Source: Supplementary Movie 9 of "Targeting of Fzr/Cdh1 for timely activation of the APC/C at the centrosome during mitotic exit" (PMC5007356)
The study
The APC/C is a ubiquitin ligase that marks cell cycle proteins for destruction. The authors study its activator Fzr at centrosomes, using cultured fly cells, fly tissues and live larval neuroblasts (neural stem cells), and follow the kinase Aurora A (AurA) as a possible target.

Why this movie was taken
It shows a live third-instar larval neuroblast expressing AurAΔAb-GFP (green), an AurA lacking residues 46–85, which include the A-box, a motif reported to serve as a destruction signal in vertebrate Aurora A. mCherry-Tubulin (red) shows microtubules and is used to follow mitosis. Both are driven by the neuroblast-specific wor-Gal4. Other movies show intact AurA-GFP for comparison. Spinning-disk confocal, single optical sections, one frame every 30 s; printed clock in min:s from -11:00 to 18:30, with zero most likely at anaphase onset (not stated for this file). Scale bar 5 µm. Single panel.

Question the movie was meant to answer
How does the AurAΔAb-GFP signal at the centrosomes change, if at all, as the neuroblast goes through and leaves mitosis?

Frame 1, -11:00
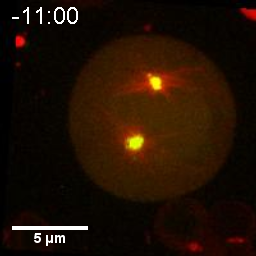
This larval neuroblast, a stem cell about 11 µm across, is preparing to divide. Neuroblasts divide asymmetrically, renewing themselves and budding off a small ganglion mother cell, and their two centrosomes build the spindle poles. In other work, AurA on mitotic centrosomes promotes recruitment of pericentriolar material and microtubule growth, then declines as cells leave mitosis, when APC/C with Fzr tags many mitotic proteins for destruction. The AurA here lacks residues 46–85, including the A-box, so the movie tests whether centrosomes still lose it on schedule. A fall in signal could reflect destruction, but also release into the cytoplasm or centrosomes leaving the single optical section.

Both centrosomes already carry concentrated AurAΔAb-GFP, with a weaker pool throughout the cell, so losing this segment does not prevent centrosomal loading. Each nucleates microtubules: mCherry-Tubulin marks asters, and the fibres from one sweep around a region between and beside the centrosomes where tubulin is sparse, probably the still-intact nucleus. The centrosomes are about 4 µm apart in this plane and no bipolar spindle joins them, which fits prophase, with centrosomes maturing and perhaps still separating. Neighbouring cells show little GFP, as expected from neuroblast-restricted wor-Gal4 expression.

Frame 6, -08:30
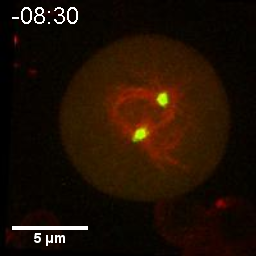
The neuroblast has begun assembling its spindle, probably just after nuclear envelope breakdown. The long astral fibres thin out first, and by -10:00 tubulin haze fills the formerly sparse region between the centrosomes, as expected once tubulin can enter the nuclear space. From -09:30, curved microtubule bundles link the two centrosomes and extend beyond one of them, bowing around tubulin-poor pockets that may hold the unlabelled chromosomes. The array is not yet a fusiform spindle, which fits prometaphase.

The centrosomes stay about 4 µm apart until -09:00, then lie under 3 µm apart by -08:30. Inward pulling as microtubules engage chromosomes could do this, but so could tilting of the spindle, since one optical section shows only projected distance.

AurAΔAb-GFP stays strongly concentrated at both centrosomes, but they behave differently. The one that began larger becomes more compact and loses about a fifth of its signal, so the two end nearly equal, while the other changes little. In other work Fzr acts mainly late in mitosis, so compaction, release into the cytoplasm or a focus shift is likelier than Fzr-dependent destruction. Both also carry about a third less mCherry-Tubulin, probably as microtubules reorganise.

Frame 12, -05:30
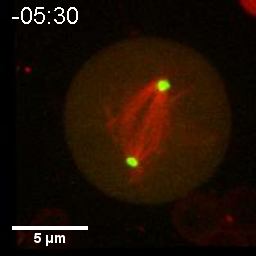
The neuroblast passes through a near-monopolar state and then builds a bipolar spindle. Its centrosomes move together until they are about 1 µm apart at -08:00 and -07:30, with microtubules splaying outward from the pair. Both stay sharp in the same section, so real inward movement now seems likelier than the tilting I offered earlier, though some tilt may contribute. Pulling on bundles attached to chromosomes, or minus-end motors, could draw them in.

After -07:30 the centrosomes move apart, first at nearly 3 and then about 2 µm per minute, reaching 5.4 µm by -05:30. Bundles first bridge them, then thicken into a spindle, while a stray side bundle is largely drawn in. In other work, kinesin-5 slides antiparallel microtubules to push poles apart, which probably happens here too. Tubulin-poor gaps remain, and chromosome alignment cannot be judged, so this is late prometaphase or approaching metaphase.

AurAΔAb-GFP remains concentrated at both poles, but the centrosome that has been losing signal is clearly the smaller one from -07:00 and by -06:00 holds a little over half of what it had at -11:00. The other keeps nearly all of its signal. The shrinking pole stays sharp and round, so it may really be compacting or releasing AurA, although a pole slightly off the focal plane could contribute. Either way, this one-sided drop comes before anaphase and does not look like mitotic-exit clearance.

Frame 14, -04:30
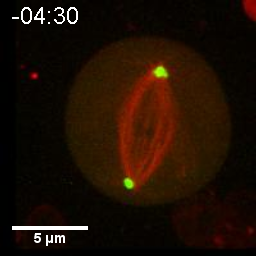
The neuroblast stretches its spindle to nearly its full width, turning a compact bundle array into a clean bipolar, fusiform one. The centrosomes go from about 5.5 µm apart to 6.8 µm at -05:00 and 7.6 µm at -04:30, possibly slowing. Outward sliding of antiparallel microtubules probably continues, and astral pulling from the cortex may help. The cell stays round, so this is not anaphase elongation.

The remaining side bundle merges into the spindle, and the fibres beyond the lower centrosome disappear. Strong outer bundles now bow around a tubulin-poor core crossed by faint fibres. The chromosomes probably sit there, which fits late prometaphase or early metaphase, although alignment is still invisible.

One pole lies about 1 µm from the cortex and the other about 2 µm, the latter with the larger AurAΔAb-GFP spot and short astral fibres. In other neuroblasts the apical, self-renewing side keeps the stronger aster, so polarity can be guessed but not shown. Both poles retain AurAΔAb-GFP, with no clear loss.

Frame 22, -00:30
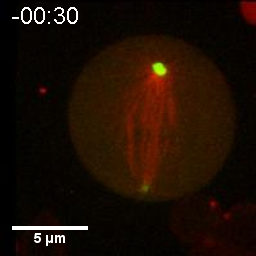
The neuroblast is holding a metaphase-like spindle: the outward forces and the inward pull from chromosomes and motors now probably balance. Pole separation, slowing earlier, rises only from 7.6 µm to a plateau near 8.3 µm by -03:00, and is about 7.9 µm now. The spindle is broadest around -04:00, then narrows. From -03:00 to -02:00, bundles from both poles are interrupted near the middle, as if kinetochore fibres end on an aligned but unlabelled chromosome plate. The cell stays round, with no anaphase elongation, so it may be waiting on the spindle checkpoint.

AurAΔAb-GFP stays bright at both poles until -02:00. The smaller, cortex-side pole then dims sharply by -01:00 and further by -00:30, while the larger pole is undiminished. Destruction by Fzr-activated APC/C, mostly a late-mitotic activity in other work, would not readily explain such one-sided loss. That pole has probably tilted out of the optical section, consistent with the slightly shorter projected spindle, though local loss cannot be excluded.

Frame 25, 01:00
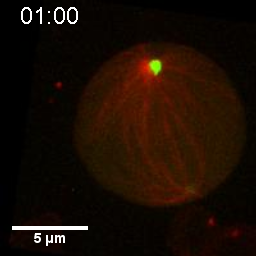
The neuroblast is probably entering anaphase, remodelling its spindle while its largest AurAΔAb-GFP pool stays in place. At 00:00 it still has a compact fusiform spindle. By 00:30 the bundles splay, and by 01:00 they thin into a loose fan as the larger centrosome sends long fibres toward the lateral cortex. Other fibres run along the cortex beside the smaller pole. In other work, falling Cdk1 activity lets astral microtubules lengthen at anaphase, which could explain this. Separated chromosomes are not visible, however, the cell remains round, and pole separation rises only from 7.9 to about 8.4 µm, within its earlier range, so strong spindle elongation has not begun.

The smaller pole swings relative to both the larger pole and the surroundings, perhaps under cortical pulling, though whole-cell rotation is possible. It remains very faint, consistent with leaving focus, while the larger centrosome shows no obvious AurAΔAb-GFP loss. It is still too early to judge retention through mitotic exit.

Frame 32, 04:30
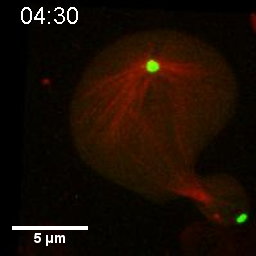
The neuroblast goes through anaphase and begins an asymmetric cytokinesis, with AurAΔAb-GFP still concentrated on both centrosomes. Pole separation jumps from 8.4 to about 9.7 µm by 01:30, then reaches 11.5 µm by 03:30 and levels off. A furrow starts on one flank at 02:00 and by 03:00 pinches off a bud about 3 µm wide, the future ganglion mother cell. Central-spindle microtubules compact into a dense bundle at the neck, probably bundled by midzone crosslinkers and squeezed by the contractile ring. The neck is still open.

The smaller centrosome returns brightly at 01:30, supporting loss of focus rather than degradation earlier. It enters the bud and becomes elongated by 03:00, perhaps as its centrioles separate. The larger centrosome stays in the neuroblast with a strong aster, supporting the earlier polarity guess.

AurAΔAb-GFP thus shows no obvious loss into telophase, although a modest decline could be hidden if these bright spots are saturated. Intact AurA-GFP must be compared to show that retention is abnormal.

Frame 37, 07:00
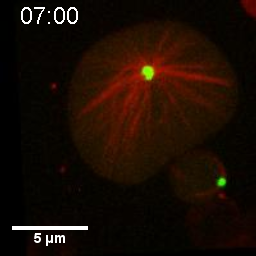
The neuroblast is finishing cytokinesis and dismantling its central spindle, while both daughters' centrosomes keep AurAΔAb-GFP. The midzone bundle thins steadily from 05:00, is only a faint strand inside the bud by 06:30, and no tubulin visibly crosses the neck at 07:00. The furrow has probably closed, though this single section cannot show abscission. The ganglion mother cell rounds up to about 3.7 µm and settles against the neuroblast, cutting centrosome separation from 11.6 to about 8.7 µm. Its microtubules end up at its edge around a tubulin-poor interior, perhaps a reforming nucleus.

The neuroblast's aster becomes more radial, with long bundles reaching the cortex. In other work, this centrosome normally stays active into interphase, so a persistent aster need not reflect retained AurA. Its spot becomes slightly lobed at 07:00, perhaps centrioles parting. The daughter's spot turns round, weakening my earlier centriole-separation guess there. It dips at 06:30 but recovers by 07:00, so sustained loss is not evident.

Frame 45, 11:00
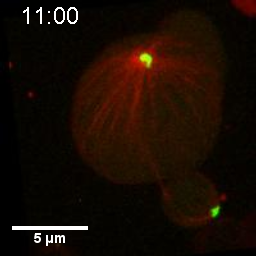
The neuroblast is settling into interphase-like organisation, with AurAΔAb-GFP still concentrated on both daughters' centrosomes 11 minutes after probable anaphase onset. Its thick bundles fade, first those toward one flank by 08:30, and a finer fan sweeps toward the ganglion mother cell around a tubulin-poor area, perhaps the reforming nucleus. The AurAΔAb-GFP spot changes from lobed to hooked by 10:30 as tubulin overlap increases, which could mean centrioles parting or pericentriolar material reorganising. The extent of its brightest core shrinks after 09:00 and its total signal falls by roughly a tenth or slightly more; the daughter's spot becomes irregular and dips by a similar amount. Both changes are small enough to come from reshaping or focus, so a real decline is only hinted at.

By 11:00 the neuroblast abruptly pushes out a bulge with few microtubules beside its centrosome, perhaps through local cortical weakening and pressure. Centrosome separation rises from 8.7 to about 11 µm as the daughter's centrosome shifts to its far side and the daughter moves outward.

A faint tubulin strand crosses the neck from 10:30, so my suggestion that the furrow had closed was premature: a cytoplasmic bridge may persist, or a midbody remnant may have entered the section.

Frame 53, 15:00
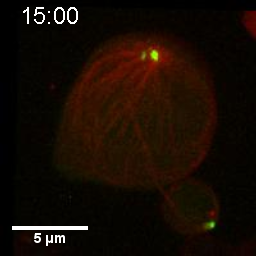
The neuroblast now appears to be splitting its centrosome, making centriole parting the better explanation for the earlier hooked spot. A dimmer AurAΔAb-GFP spot emerges beside the bright one at 13:00, about 0.6 µm away, then fades further while lying 0.7–0.8 µm away. The main microtubule fan remains focused on the bright spot. In other work on neuroblasts, the mother centriole loses its pericentriolar material and migrates away while the daughter keeps its material and aster (PMC5419478), so the faint spot is probably the mother, unless it is partly out of focus.

AurAΔAb-GFP is now declining, slowly: the two spots together lose about a third of their signal between 11:30 and 15:00, the bright one becomes more compact, and the ganglion mother cell's spot shrinks. The cytoplasmic signal hardly changes, so bleaching is an unlikely cause. The faint spot's early dimming suggests local release, but slow destruction could also contribute, and the movie cannot separate them.

The neuroblast's cortex bulges at successive places, mostly alternating between the side beside the centrosome and a flank from one 30-second frame to the next. Each bulge at first contains few microtubules, as expected if pressure drives cytoplasm into whichever part of an unstable actomyosin cortex is weakest. The tubulin strand persists at the neck, favouring a lasting bridge.

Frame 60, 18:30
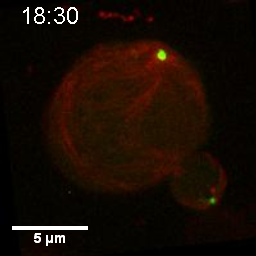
The neuroblast ends the movie with AurAΔAb-GFP concentrated on one active centrosome, 18.5 minutes after probable anaphase onset. The fainter neighbouring spot becomes weak specks about 1 µm or more away by 17:00 and is barely detectable by 18:30, while the main spot stays compact and bright. This fits local shedding by a departing mother centriole, though centriole identity is unmarked and loss of focus could contribute. The ganglion mother cell's spot disappears at 17:00 and 18:00 but returns, smaller, at 18:30, so those absences reflect focus, although a real decline is likely too.

The microtubule fan loosens into curved bundles, many following the cortex and others skirting a large tubulin-poor area, probably the interphase nucleus. Bulges still appear, and a shallow one remains on one flank at 18:30, but the cell is rounder than when bulging was strongest. The long strand toward the neck is lost, weakening the case for a lasting bridge.

AurAΔAb-GFP therefore persists past mitotic exit but is not fully stable. The neuroblast's centrosomal signal is now about 40% below its level at 07:00, most of that fall coming before this interval as the second spot split off and faded; the remaining spot holds nearly steady. Attributing the persistence to escape from Fzr-dependent destruction requires intact AurA-GFP at matched times and expression levels.

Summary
This larval neuroblast builds its spindle from two centrosomes, divides asymmetrically and returns to an interphase-like state with one dominant centrosome. At -11:00 both centrosomes hold AurAΔAb-GFP and nucleate asters. Nuclear envelope breakdown probably follows by about -10:00. The centrosomes then converge to about 1 µm at -08:00 before moving apart, probably by motor-driven sliding, into a bipolar spindle by -04:30. Meanwhile one centrosome, at first the larger, shrinks to a little over half its AurAΔAb-GFP signal and becomes the smaller pole. A balanced, metaphase-like spindle holds until about 00:00. Microtubules splay by 01:00, and the poles separate to about 11.5 µm by 03:30 while a furrow, begun at 02:00, pinches off the small ganglion mother cell. The central spindle is largely dismantled by 07:00. The neuroblast keeps the centrosome that is larger from -07:00 on, with the stronger aster, as in other work on these stem cells. It bulges from 11:00, and a second, fading AurAΔAb-GFP spot separates from the main one from 13:00. By 18:30 microtubules curve along the cortex and around a probable nucleus, and both daughters retain a focused AurAΔAb-GFP spot.

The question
AurAΔAb-GFP loads onto both centrosomes before spindle assembly, stays concentrated there through mitosis, and then declines slowly and incompletely. The neuroblast's centrosomal signal changes little overall from -11:00 to 09:00, then falls, mostly between 11:30 and 15:00, to about 40% below its 07:00 level at the end; the ganglion mother cell's spot shrinks more but also moves in and out of focus. Cytoplasmic signal falls only about a tenth after 07:00, so bleaching does not explain most of the late loss. The dip in one pole around -01:30 to 01:00 is best explained by focus, since it recovers at 01:30. In the study's control movie, intact AurA-GFP on the neuroblast centrosome is down by about half at 09:30 and by roughly three quarters at 11:00, whereas the fzr RNAi movie resembles this one, keeping about two thirds of its post-anaphase peak at 19:00. The comparison supports slower loss when residues 46–85 are missing. It rests on one cell each, with different display settings and unknown expression, and clipped spots here may hide part of the fall. It does not show that Fzr acts through this segment.

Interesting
First, the centrosomes nearly meet before forming a bipolar spindle (-08:30 to -07:00). Inward motors or chromosome attachments may briefly dominate, or excess AurA may disturb separation. The approach is fairly certain, its cause is not. Three-dimensional imaging with labelled chromosomes, comparing intact AurA and unmodified cells, would test this.

Second, a spot splits from the neuroblast's main centrosome and fades (13:00 to 18:30), while its neighbour stays bright. A departing mother centriole may shed AurA locally, independently of this segment; the control's centrosome also becomes two-lobed around 09:00, so splitting is probably normal. I am moderately confident in splitting, less in centriole identity. Centrobin, which marks the daughter centriole whose centrosome stays active in interphase (PMC7433902), could be imaged with a general centriole marker through the full cell depth.

Third, the neuroblast forms bulges from 11:00 that mostly alternate between two sides every 30 seconds and initially contain few microtubules. Pressure-driven blebs from a weakened cortex are likely. Similar bulges with few microtubules appear in the fzr RNAi movie after 14:00 but were not seen in the control frames examined, so lasting AurA might disturb the cortex, although stress from culture, imaging or overexpression could do the same in single cells. Imaging myosin and actin in many control and mutant cells at lower light doses would help distinguish these.

